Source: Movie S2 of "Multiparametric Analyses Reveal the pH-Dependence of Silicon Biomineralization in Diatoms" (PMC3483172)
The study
The authors grow the marine centric diatom Thalassiosira weissflogii in artificial sea water at different external pH values, and study growth, internal pH, silicon content and how the silica cell wall (the frustule, made of valves) is built.

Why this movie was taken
It is part of the basic description of wall building in single living cells. Cells sit unfixed in a capillary under slow, constant flow of medium, which can make them drift. The medium contains 1 µM HCK-123, a green-fluorescent weak base that concentrates in acidic compartments and becomes trapped in newly made silica. Left: transmitted light (DIC in the caption, bright-field in the methods). Right: HCK-123 fluorescence, in grey, same field. Single plane, 10× objective, 19 °C, white light between images. 97 images at 3.33 mHz, one every 5 min, about 8 h. No scale bar; cells are about 10 µm wide. The pH is not stated for this movie (probably 7.8).

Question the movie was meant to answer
In individual living cells, where and when does the dye signal change, and what happens to the cells' shape and number over the same hours?

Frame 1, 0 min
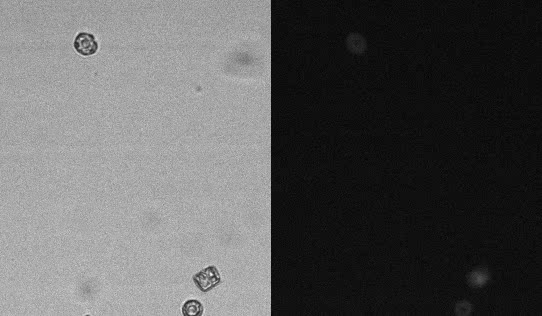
Each Thalassiosira weissflogii cell lives in a silica box: two round valves joined by girdle bands. A round outline is therefore a cell seen valve-on, and a rectangular one is seen from the side (girdle view). From other work on diatoms, the cell lengthens along the axis between its valves as it grows, then divides across it. Each daughter then builds its missing valve at the division plane, inside a flat, acidic silica deposition vesicle beneath the plasma membrane, and the finished valve is exocytosed. HCK-123 should gather in acidic compartments, including vacuoles, and stay trapped where silica polymerizes. A lasting, sharp band would therefore suggest new wall, while a diffuse or fading signal would suggest acidic storage.

At the start, no cell shows a band or disc of labelled new silica. Two valve-view cells hold only faint, diffuse signal, probably dye in acidic compartments, perhaps with some autofluorescence. The girdle-view cell is brighter, with a blurred concentration near its middle, and transmitted light hints at a partition of its contents. It may be preparing to divide or already dividing, but vacuole and chloroplast arrangement could look the same; side-on viewing also stacks more dye along the light path. It is the cell best oriented to reveal valve formation.

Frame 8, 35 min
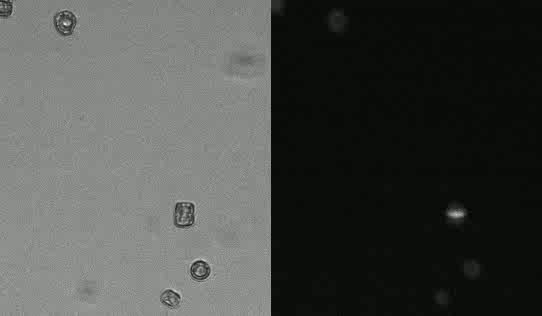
The girdle-view cell is now building wall across its middle, which favours the dividing-cell reading of its earlier partition. By 10 min its diffuse HCK-123 signal has sharpened into a thin line midway between the two old valves. By 30-35 min that line is a bright band spanning most of the cell's width. The band turns with the drifting cell, so it belongs to a fixed internal plane. The neighbours stay faint and diffuse, so the brightening is specific to this cell.

The plane fits two daughters, each probably extending a flat silica deposition vesicle against the other, with dye first gathering in the acidic lumen and then being trapped as silica polymerizes. At this resolution two back-to-back valves would merge into one band, and brightness alone cannot separate acidity from trapped silica. In other centric diatoms, valves grow from the centre outward; the band's apparent lengthening is compatible with that.

The cell has not visibly lengthened or separated; the additional cells drifted in.

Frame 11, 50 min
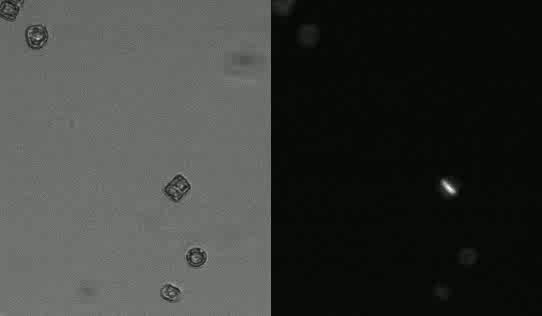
The dividing cell is still loading HCK-123 into its division plane, and the new valves are still filling in from the middle toward the side walls. Measured against the transmitted-light background, its total signal rises about 1.6-fold from 35 to 50 min, with no plateau after 40 min. The middle of the band stays brightest and the outer ends are only about 40% as bright, so the label nearly reaches the side walls but the valve margins are just beginning to fill.

The diffuse signal away from the band stays about constant instead of being drawn down. The plane is therefore gaining new dye, presumably from the medium, and not just collecting what the cell held at the start. The neighbours do not brighten in step, which argues against a general rise in staining, although the cell's turning may bring the plane more edge-on and exaggerate the sharpening.

In another diatom, silicification also starts at the cell apex and advances radially, with the vesicle expanding as it goes (PMC9886994). Filling from the centre fits that, but continued acidification of the vesicles could contribute. In transmitted light, a cross-partition now coincides with the band. The daughters remain together inside the unlengthened parental box, so wall building precedes any visible separation.

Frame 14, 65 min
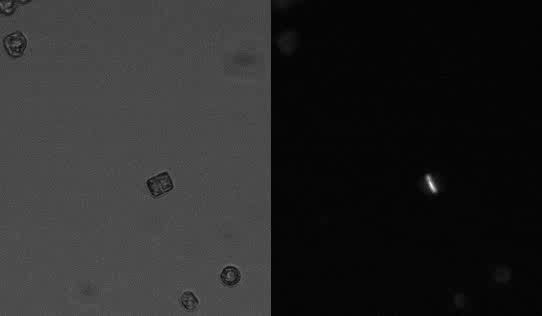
The dividing cell keeps building in its labelled division plane, and the new valves are still both loading dye and filling toward their margins. From 50 to 65 min the HCK-123 signal, relative to the transmitted-light background, rises by about another quarter. The outer ends gain fastest, from about 40% to half of the central brightness, so spreading toward the side walls has not finished. The band turns with the cell, as expected of a fixed internal plane.

Both channels darken on screen only because the display is rescaled as the band brightens: the neighbours look dimmer too, yet keep about the same proportion to the background. The darkening therefore hides accumulation rather than showing dye loss. Steady accumulation about half an hour after the band became bright fits silica trapping more and more dye, but vesicles that stay acidic and grow would look the same.

The band is narrower at 65 min, with a slight bow, perhaps because turning presents the plane more edge-on. The daughters have not separated, and the box has not lengthened. The neighbours remain faint and diffuse, with no division plane labelled.

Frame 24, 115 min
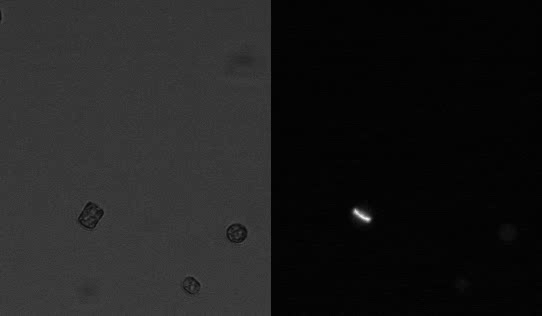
The dividing cell keeps adding dye to its new valves, and the addition now reaches their margins. From 65 to 115 min the HCK-123 signal, relative to the transmitted-light background, rises about 1.7-fold. The ends of the band climb from about half to more than four-fifths of the central brightness, and its half-height length grows from about 16 to 18.5 on a scale where the cell is 20 wide. Together with the earlier central brightness, this is the order expected if the valve fills from its centre and finishes at the rim, although focus and orientation also matter at the ends.

The band is bowed toward one daughter, most strongly at about 95-110 min, with its middle displaced by roughly half a micrometre. The curve keeps the same sense as the cell turns. One daughter may press its soft new valve into its sister, perhaps through unequal turgor, or the vesicles may be moulded this way; a tilted disc could exaggerate the curve.

Rising signal in a fixed plane more than an hour after the band became bright fits dye being trapped in growing silica, without excluding lasting acidity. The neighbours remain faint. The daughters remain together, with no lengthening of the box. No new division is visible; one neighbour is merely drifting out of view.

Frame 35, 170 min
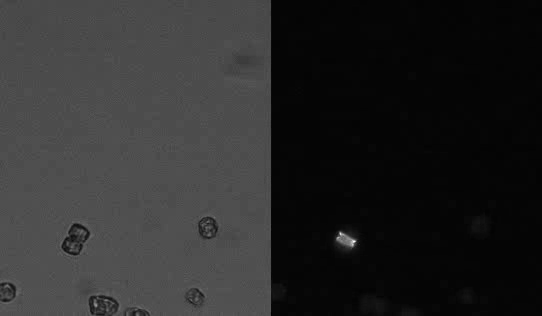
The daughters finish loading their new valves and then part, each taking one. The HCK-123 signal, relative to the transmitted-light background, levels off at about 120-130 min, at roughly six times its starting value, and slips by about a fifth by 160 min. The levelling probably marks the end of most deposition. The later fall could be unbound dye leaving the vesicles as the valves are exocytosed, but tilt or focus could produce it too.

Separation follows closely. The box, constant in length until about 140 min, is slightly longer and notched on one side by 145-150 min, and is almost a fifth longer by 165 min. The shared band forks at one end at 155 min, opens into a broader, paired structure with bright corners by 160 min, and is wider still by 170 min, as the pair pinches into two offset, touching boxes. This supports the earlier idea of two back-to-back valves.

The valves are probably exocytosed by now, since the daughters could hardly part otherwise, though exocytosis itself is not seen. Label that stays with the parting surfaces strongly favours dye trapped in silica. The bright corners are probably valve rims seen edge-on; the fainter signal between them may be valve faces bulging or tilting. The earlier bow lessens before separation, so it was probably not a fixed valve shape.

Other new cells drifted in, and none shows a labelled division plane.

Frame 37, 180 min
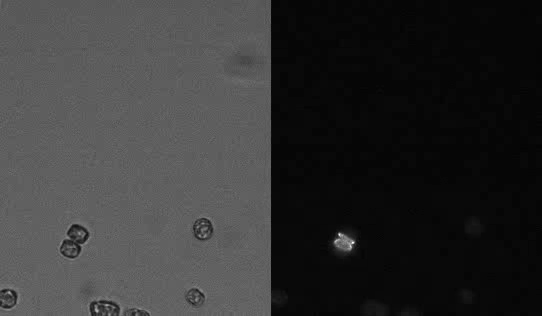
The daughters now behave as two hinged cells, each carrying its own new valve, rather than as one box with a shared wall. Little changes until 175 min. By 180 min a deeper notch separates them and the lower daughter looks rounder, suggesting that it is tilting toward valve view while still touching its sister.

The HCK-123 signal splits unevenly to match. Next to the upper daughter it keeps two bright corners, as expected of a valve rim seen nearly edge-on, while on the lower daughter it opens into an oval with a brighter margin. That oval is probably the new valve turning its face toward us, which favours tilting over bulging as the source of the fainter signal between the corners. Label that keeps a disc-like shape as the cell turns fits dye fixed in a rigid silica wall better than dye in a soft acidic vesicle.

The remaining contact could be adhesion, a thread or leftover girdle overlap; none is resolved. The neighbours stay faint and diffuse.

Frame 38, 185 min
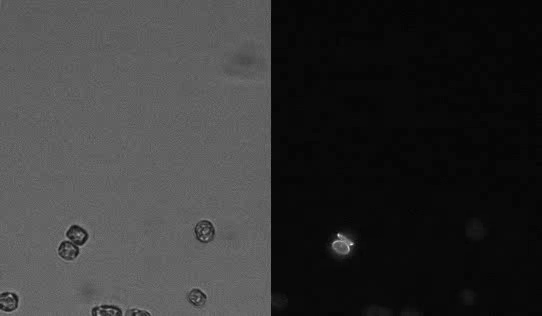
The two daughters now clearly carry separate valves, and the lower one is still swinging its new valve toward us. In five minutes its HCK-123 signal opens from a ragged oval into a clean, closed ring with a fainter interior, while its sister's valve stays nearly edge-on as a line with bright ends. This confirms tilting, and resolves the two valves that were merged in the single band.

The ring and the bright ends are probably the same feature, a label-rich rim, seen from two angles. That supports the earlier idea of extra silica at the valve margin. The mantle, the down-turned edge of the valve, would also look brighter because more labelled wall lies along the light path, so the ring alone does not prove denser silica. The fainter interior is probably the thin valve face.

The shape sharpens by rotation, not visible growth. The daughters still touch, and their neighbours remain faint.

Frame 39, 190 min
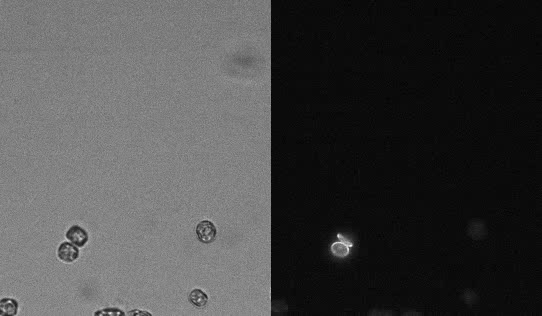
The lower daughter keeps turning toward valve view while still attached to its sister, so the pair continues to loosen by pivoting rather than by pulling apart. Its outline is rounder in transmitted light, and its HCK-123 ring has opened a little further, though it is still slightly oval. The ring fills most of the cell's width, as a full-sized new valve should.

The sister's valve remains steeply tilted, a narrow streak crossing close to the edge of the ring, with its ends less pronounced than before. That probably reflects a small tilt or focus change rather than lost silica.

The label rotates with each cell without spreading through the cytoplasm, which again fits dye held in a rigid wall. The whole display lightens as the label spreads over a face turned toward us and its brightest points weaken, but the pair's total signal, relative to the transmitted-light background, changes by only a few percent. Neither daughter has therefore gained detectable wall, and no neighbour has started a labelled plane.

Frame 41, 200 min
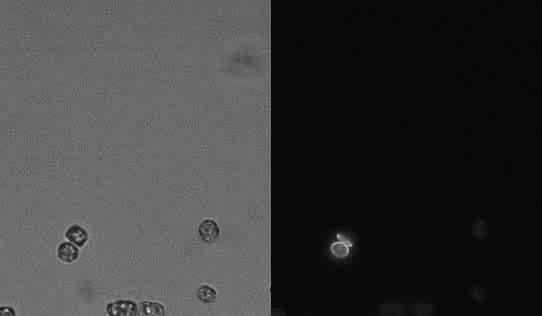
The daughters have settled into a stable pair: the lower one has stopped turning, and they neither pull further apart nor build detectable new wall. Its HCK-123 ring keeps the same slightly oval outline and fainter interior through 200 min, beside the sister's steeply tilted streak. The label has now stayed with both valves for about 40 min since the band opened, with no spread into the cytoplasm, as expected of dye trapped in finished silica. In other diatoms, daughters add girdle bands after valve formation as they lengthen; no labelled band or lengthening is visible here, though thin bands could escape detection at this resolution.

More of an elongated, lobed cell or touching pair has drifted into view below. It shows only faint, diffuse signal, so its shape alone does not indicate current valve formation; if it is a divided pair, its valves were probably made before dye exposure. The transmitted-light dimming is field-wide, not cellular.

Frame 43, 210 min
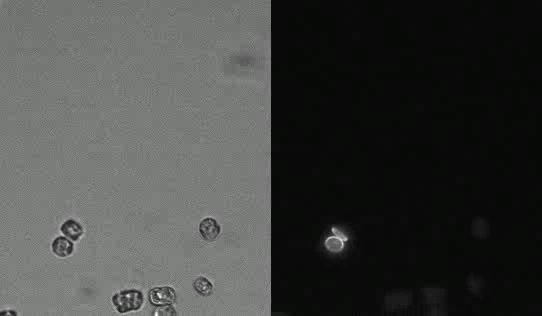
The daughters remain a hinged pair with finished walls, and neither adds detectable silica. They drift together still touching, and the lower valve keeps its sharp HCK-123 rim and fainter face. Its ring is still slightly oval, so the valve remains somewhat tilted. The sister's streak now reads a little more as a narrow, closed loop, consistent with a second disc seen steeply from the side. About 50 min after the band opened, the label is still confined to the two valves, as expected of dye locked in silica.

The bodies drifting in below now show a gap, so they are probably separate cells rather than one lobed cell or a bound pair. The broader one has lobed, partitioned contents and could be a cell near division, but chloroplast arrangement could look the same. Its HCK-123 signal is faint and diffuse, so no valve formation is detectable there yet.

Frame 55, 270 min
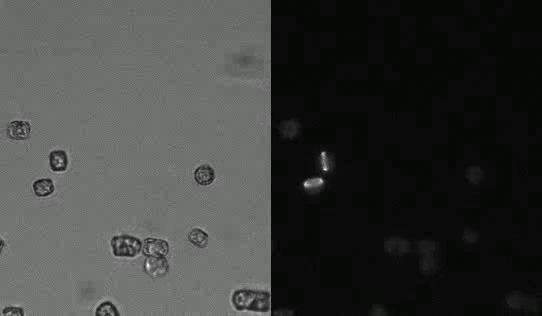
The daughters are now separate cells: they still touch at 220 min, but a gap opens around 230-240 min and persists to 270 min. They continue to drift side by side, so a fine thread could still link them, but none is resolved and shared flow would look the same. The "stable pair" I described at 200 min was only a pause.

As the lower daughter turns, its HCK-123 ring narrows into a bar with bright ends, directly showing that these are one valve rim seen from different angles. Viewed nearly side-on, each daughter carries label at only one end. Its opposite end stays unlabelled, as expected if each cell inherited one old valve and built one new one. The label's persistence through separation and rotation strongly supports dye locked in silica.

Neither daughter clearly lengthens or starts another valve. The lobed neighbour remains undivided and faint, and the newcomers, including a long, partitioned cell, drifted in without a labelled plane.

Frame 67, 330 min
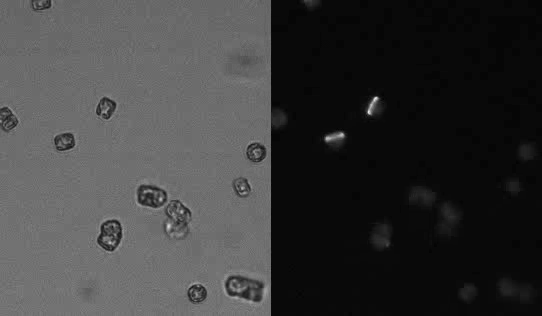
The daughters now behave as independent single cells, each keeping the valve it built. The gap between them widens steadily, from about a cell's width or less to nearly two by 330 min, and the upper daughter swings round while its sister's orientation changes less. A short, taut link is therefore unlikely, though a long, slack thread would be invisible here.

As the lower daughter's valve comes edge-on, its HCK-123 outline narrows to a straight bar, matching its sister's. The faint cell body lies to one side of each bar, so each new valve caps one end of its cell. Nearly three hours after the band opened, the label remains sharp, consistent with dye locked in silica. Neither daughter clearly lengthens or adds labelled wall.

A large, notched body that drifted in turns to look two-lobed, perhaps a touching pair. It carries a small, persistent bright spot at its edge, possibly an acidic compartment or a fragment of labelled silica, but no division band. The other neighbours stay faint.

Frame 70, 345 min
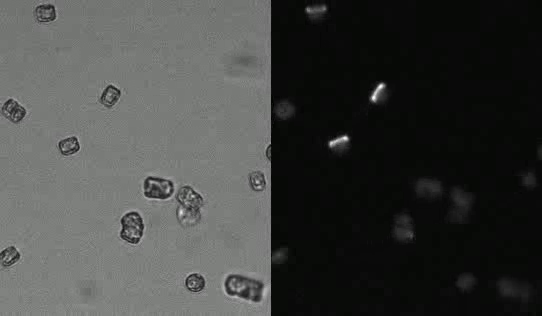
A second labelled valve, on a different cell, is now in view, so wall building in this culture is not limited to the pair we have followed. A cell drifting in at the top shows an HCK-123 bar with brighter ends across one end of its body by 340 min, and the bar is still there at 345 min. At 330 min only its lower, diffusely stained part was in the field, so the bar was revealed by drift, not newly made. Its place at one end fits a daughter that divided out of view during dye exposure. Its bar is dimmer than the pair's, which could mean less trapped dye, but focus or tilt would look similar.

The two daughters drift further apart, and each keeps its bright terminal bar, with no clear lengthening or new labelled wall. The cell near the left edge looks partitioned in transmitted light, yet its signal stays faint and diffuse: partitioned contents alone do not indicate valve formation.

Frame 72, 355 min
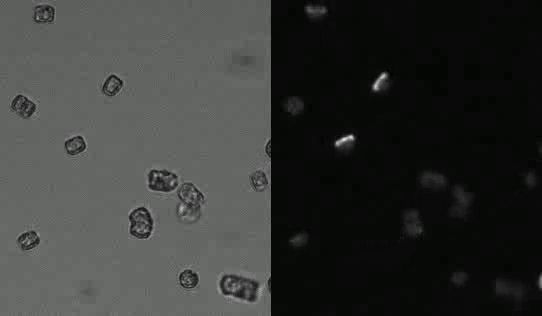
The two daughters have reached a quiet phase, holding finished valves with no detectable new wall and no clear lengthening. Each keeps its HCK-123 bar at one end, with only a faint glow in the cell body beside it. The upper daughter's bar looks a little more curved by 355 min, most likely because its valve is tilting slightly as the cell turns. The cell at the top also shows a broader, more ragged bar with bright ends, as expected of a rim tipping out of edge-on view. Its label looks dimmer, but tilt or focus could explain that as well as dye loss.

A strongly labelled edge of another cell drifts into view at the lower right at 355 min. It is probably a further recently made wall, but too little of the cell shows to tell a terminal valve from a division band. The partitioned and lobed neighbours remain faint, with no division plane labelled.

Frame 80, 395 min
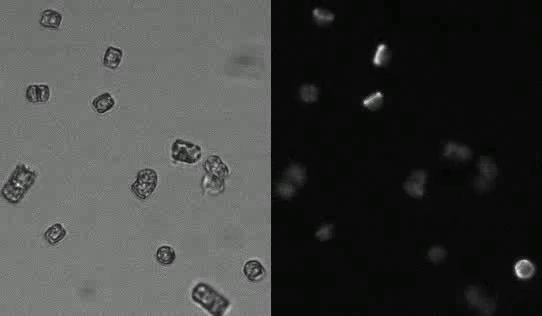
The two daughters remain in a quiet phase, holding finished walls. Each keeps its terminal HCK-123 bar almost four hours after they parted, with no clear lengthening or second labelled plane. They drift closer again by 395 min, so their spacing follows flow rather than continuing separation.

The labelled edge seen at 355 min belongs to a cell in valve view. As it drifts in by 370-375 min, it shows a bright ring around a fainter but clearly labelled face, consistent with a complete new valve seen face-on. The margin is about one and a half to two times as bright as the face, which again fits a rim or mantle. This view cannot distinguish one terminal valve from two stacked at a division plane, and the wall was already labelled on arrival.

The small partitioned cell turns, and its faint signal resolves into two halves separated by a dark midline. Its contents are probably divided, but no labelled silica lies between them: valve building may not have begun, or the valves may predate dye exposure. Chloroplast arrangement remains possible. The other large, partitioned cells also lack bands.

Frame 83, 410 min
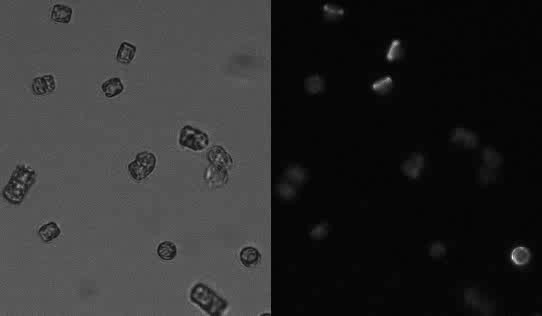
The labelled cells remain in their quiet phase: they hold finished valves, with no detectable new wall or division. Both daughters keep their HCK-123 bars with bright ends at one end of the cell, more than four hours after they began to part, and their bodies do not clearly lengthen. The cell at the top turns slightly, and its ragged label narrows back into a bar with bright ends. This supports tilt, rather than dye loss, as the cause of its earlier raggedness.

The valve-view cell keeps its bright rim around a fainter face, much like the lower daughter's ring earlier. Both channels dim on screen by 410 min, but the face keeps the same brightness relative to the transmitted-light background, so it has not lost dye.

The small partitioned cell turns until its halves look offset and its fluorescent midline blurs. It and the larger lobed cells still show no labelled division plane.

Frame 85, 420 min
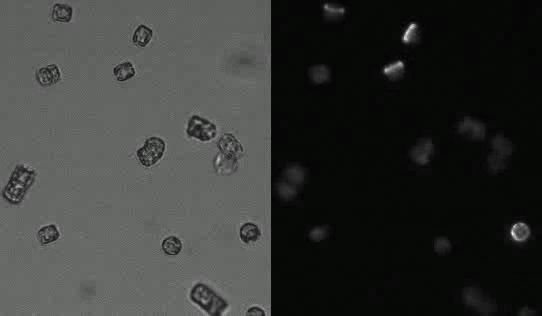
The labelled cells stay in their quiet phase, with finished valves and no detectable new wall or division. Both daughters keep HCK-123 in a bar at one end and only a faint glow in the body beside it. The upper daughter's bar bows slightly as that cell turns, while its sister's stays nearly straight, so tilt explains the curve better than reshaping of a rigid valve.

The valve-view cell keeps its bright rim and fainter face at 415 and 420 min, after the field-wide dimming at 410 min has lifted. The contrast therefore belongs to the wall, either a mantle seen along its height or more silica at the margin.

The large lobed and partitioned cells keep two diffuse masses or an uneven glow, with no sharp line between. They may have stored dye in acidic vacuoles without starting valves, or have divided before dye exposure. The small partitioned cell now shows a single faint patch, probably because it has turned. A newcomer at the lower edge shows only a weak glow so far.

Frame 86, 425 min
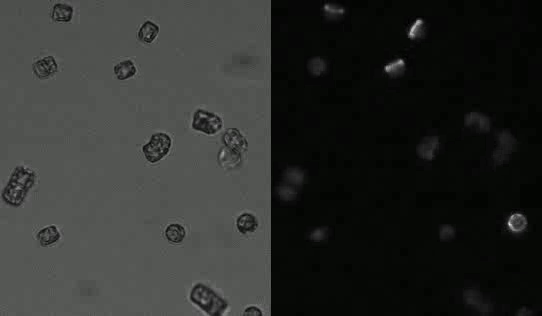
[425 min] No cell visibly starts a valve, divides or lengthens in these five minutes, so the quiet phase continues. Both daughters keep HCK-123 in the terminal bar, more than four hours after they began to part, and the valve-view cell keeps its rim and fainter face while drifting. Label that holds the same pattern as cells move again fits dye locked in silica.

The notched body near the centre turns, so its indentation shows more clearly on one side and its diffuse signal looks more compact. Rotation explains this more simply than redistribution of acidic compartments, and no line forms across it. The long cell at the left still holds two diffuse masses with a dark gap between them; its contents may be divided, but no new silica is detectable in that gap. The slight dimming is shared by both channels, so it does not indicate dye loss.

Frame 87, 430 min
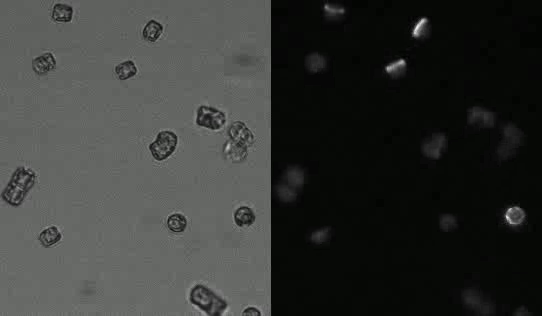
[430 min] The quiet phase continues: no cell visibly starts a valve, divides or lengthens. Both daughters keep HCK-123 in the terminal bar. The upper one's looks smoother and more line-like beside a faint cell body, probably because that valve has turned slightly more edge-on. The valve-view cell drifts several micrometres yet keeps its bright rim and fainter face, as expected of dye held in a rigid wall.

The long cell at the left now shows a clearer pale cross-line in transmitted light, where its two diffuse masses of signal meet. That strengthens the case for divided contents, perhaps two daughters still joined, but no labelled line forms there. Either valve building has not begun or those valves predate the dye; a gap between chloroplasts is still possible. The notched body near the centre stays faint, and its glow follows its indentation without forming a band. The slight brightening is shared by both channels, so it does not indicate dye uptake.

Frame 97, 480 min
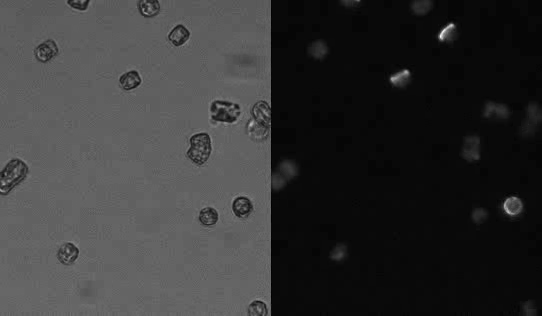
The labelled cells end the movie in the same quiet phase, with finished valves and no detectable new wall, lengthening or division. More than five hours after they began to part, both daughters keep HCK-123 in one terminal bar, with almost no loss of label over the last 50 min and no change in body size. The upper bar bows further, always outward from the cell body, which fits a turning rim or a slightly domed valve better than reshaping of finished silica. The valve-view cell keeps its ring around an even, fainter face. In other work this species grows at about 0.5 per day, less than one doubling daily (PMC5501676), so a second division so soon would be surprising.

The notched body turns but stays a single mass of granular contents with diffuse signal, so my suggestion of a touching pair is weakened. The long cell keeps two diffuse masses, but its pale cross-line is no longer distinct, leaving its division unproven. The small partitioned cell is tilting toward valve view, so that its two halves overlap. Another small cell, below the long one, now looks round, probably turned valve-on; its signal is a faint, off-centre patch without a band.

Only one division was followed from band to separation; other changes in cell number came from drift.

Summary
A *Thalassiosira weissflogii* cell divides inside its silica box, and each daughter must build one new valve, from other work inside an acidic silica deposition vesicle. In the one division followed, the mother was already brighter than its neighbours at 0 min, with diffuse HCK-123 signal. By 10 min a thin line crossed its middle. Relative to the transmitted-light background, the cell's signal then rose about sixfold, levelling off at about 120-130 min, while the display darkened because it was rescaled to the brightening band. The band was brightest at its centre at first, and its ends caught up by about 110-115 min, as expected of valves filling from centre to rim. It bowed toward one daughter, most at 95-110 min. The box began to lengthen at about 145-150 min, and at 155-170 min the band opened into two labelled surfaces as the pair pinched apart. The daughters pivoted while touching, and one valve turned into view as a ring by 185 min. A visible gap opened around 230-240 min. Each daughter then kept label at one end through 480 min, without growth, further wall building or clear dye loss. This persistence through separation and rotation strongly supports dye trapped in silica.

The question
The movie answers it partly. The where and when are clear for one cell: the division plane gains HCK-123 from about 10 to 120-130 min while the diffuse signal is not drawn down, so this is net uptake rather than redistribution. The label then stays with two parting valves (170, 210 min) and at one end of each daughter (395, 480 min). The cell does not lengthen while the band loads; one box becomes two at 145-170 min. Other labelled valves, seen from 340 and 355-370 min, were already labelled on arrival. Most neighbours stay diffuse and faint. Only one division adds a cell; other changes in number come from drift. Vesicle acidity, silica polymerization and exocytosis cannot be separated, and one cell gives no typical timing.

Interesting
1. The valve margin outshines its face, by about 1.4-1.9 times in the two valves seen as rings (185, 395, 480 min). The rim may hold more silica, or the mantle may simply add labelled depth along the light path. I am confident of the pattern, not the cause. Confocal stacks with electron microscopy of the same valves could decide.

2. Loading ends only some 30 min before the valves visibly part, and the signal slips by about a fifth between. In the study's companion movie, another cell stops gaining at about 75 min, loses about a quarter, and parts at about 150 min. The time from first band to parting is thus about two and a half hours in both, but the pause differs. The loss may be unbound dye released as the vesicles lose acidity or open, or only tilt and focus; the timing is measured, the cause a guess. Time many divisions with a membrane dye and a vesicle pH probe.

3. Large lobed or partitioned cells carry no labelled plane (395, 480 min). They may have stalled before valve building, divided before dye exposure, or merely have separated chloroplasts. My confidence in any one reading is low. DNA and membrane staining, with longer tracking in still medium, would test this.

